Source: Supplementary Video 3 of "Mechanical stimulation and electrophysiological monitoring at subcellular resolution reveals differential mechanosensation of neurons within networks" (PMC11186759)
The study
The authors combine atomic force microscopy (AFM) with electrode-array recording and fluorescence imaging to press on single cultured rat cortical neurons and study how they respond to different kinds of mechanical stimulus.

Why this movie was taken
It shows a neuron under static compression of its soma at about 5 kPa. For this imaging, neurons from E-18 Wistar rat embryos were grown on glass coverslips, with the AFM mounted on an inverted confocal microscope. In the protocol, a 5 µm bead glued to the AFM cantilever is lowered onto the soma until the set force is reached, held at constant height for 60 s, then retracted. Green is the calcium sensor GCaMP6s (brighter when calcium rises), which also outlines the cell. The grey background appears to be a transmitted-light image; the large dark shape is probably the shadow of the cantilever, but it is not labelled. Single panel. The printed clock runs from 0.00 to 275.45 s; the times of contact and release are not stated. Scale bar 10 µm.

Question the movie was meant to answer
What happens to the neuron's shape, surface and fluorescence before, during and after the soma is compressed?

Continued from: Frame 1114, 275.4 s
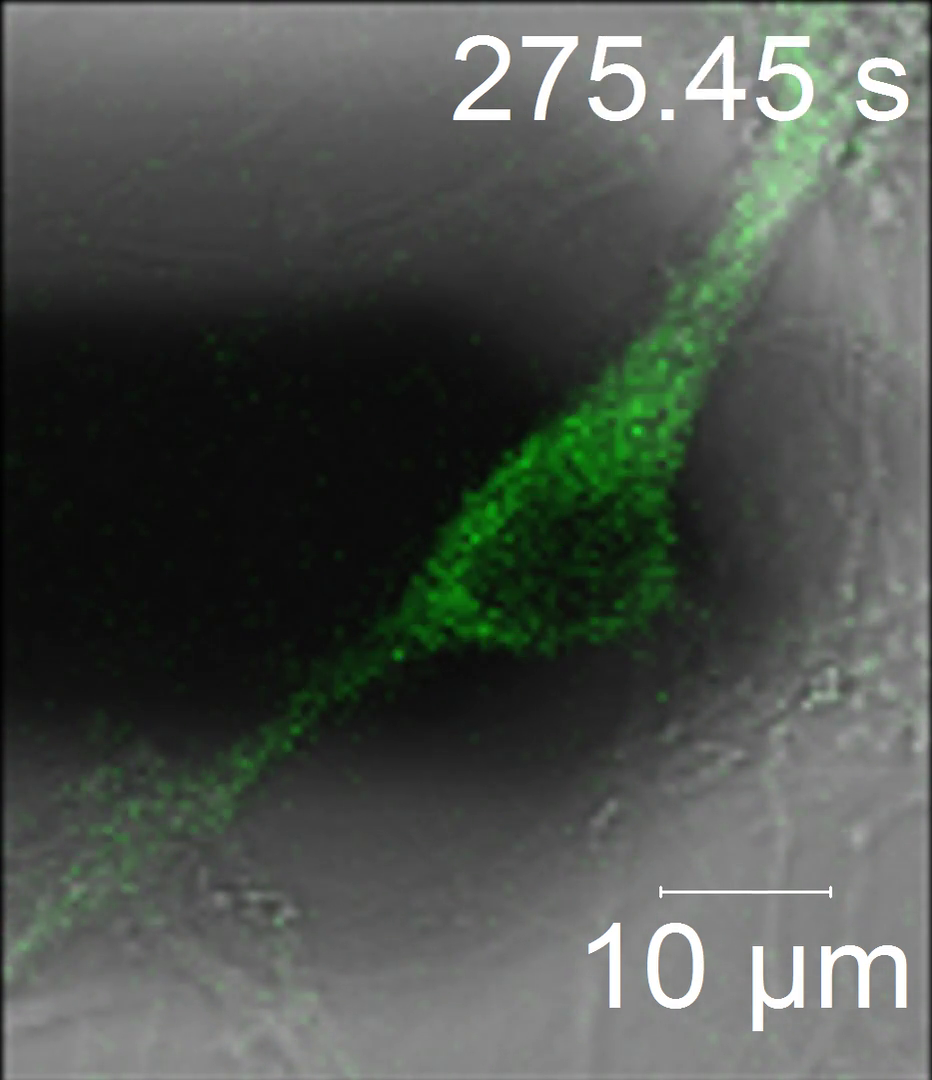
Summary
The resting neuron keeps cytosolic calcium low while its cortex, cytoskeleton and nucleus maintain the soma's shape. From 0 to about 33.7 s it stayed tapered, with steady GCaMP6s; a shift of the cantilever at 9.4 s left the cell unchanged. By 34.18 s the bead had loaded it: within a frame the soma spread by 2-3 µm on two sides, its area in this section rose by about 40% (roughly 200 to 285 µm²), and the nuclear profile grew from about 10.5 by 7.5 to 13.5 by 9.5 µm. A second, round sensor-poor area appeared between nucleus and dendrite, most likely the bead's dent. The cell held this shape until recoil began at 94.13 s, matching the 60 s protocol. About two thirds of the spread was undone within about half a second. The rest relaxed slowly: the dent filled with a time constant near 27 s and the soma outline settled with one near 50 s. This is viscoelastic behaviour: probably elastic recoil of cortex, cytoskeleton and nucleus, slowed by viscous cytoplasm. GCaMP6s never flared and remained largely outside the nucleus, so the membranes probably stayed sealed.

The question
The movie answers this largely for shape and partly for calcium. The soma is tapered before loading (0-33.7 s), broad during compression (34.18-93.6 s), mostly recovered by 95 s and nearly settled by about 200 s. Recovery is not quite complete: at the end the soma is about 4% larger in this section and sits more than 1 µm nearer the thinner process. The visible surface edge stays smooth, without blebs or gross rupture, but one optical section cannot show small, resealed tears. Fluorescence shows no rise at any stage: frame-to-frame excursions of the whole cell stay within about 5%, around a slow loss of roughly 5-10% in the processes that fits bleaching. The soma's cytoplasm also dims at release while the processes do not, probably a change of section. Large calcium overload is therefore unlikely. The companion movie of another neuron under transient 5 kPa compression shows what the sensor can report: its soma brightened more than 2.5-fold at contact and recovered within about 8 s. This neuron shows no transient of its own, so weak signals remain untested. Contact and release times are inferred from the lever and soma, without a force trace.

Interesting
1. The recovered soma and nucleus sit about 1-1.5 µm nearer the thinner process, and the nuclear profile stays about 15% larger than before loading, while nearby substrate features move by no more than about 0.25 µm. This could be residual strain, altered adhesion or a changed height of the cell in the section. Confidence is high for the shift, low for its cause. Z-stacks with membrane and actin labels, compared with unpressed controls, would test it.

2. The round sensor-poor area is most likely the bead's dent. A strip of cytoplasm separates it from the nucleus throughout the hold, its width of about 5 µm matches the bead, a similar hole appears at contact in the companion 5 kPa movie, and after release it is darker than the nucleus. It then takes about a minute to fill, so the surface keeps an imprint longer than most of the outline does. I am fairly confident of the dent; whether filling is passive flow or active cortical repair is open. Membrane and actin labels, with and without actin or myosin inhibitors, would distinguish these.

3. Rapid spreading produced no calcium flare here, whereas the companion neuron flared at the same nominal pressure. Cells may differ in their channels, maturity or excitability, or the bead's position and speed may matter; a weakly responsive sensor is also possible. In cultured cortical cells the Piezo1 agonist Yoda1 raises the frequency of calcium transients (PMC10968310), so functional channels are plausible. Confidence is moderate to high for no large response and low for the mechanism. Repeating the press on many neurons at graded pressures, ending each with high potassium and Yoda1 as controls, would test it.

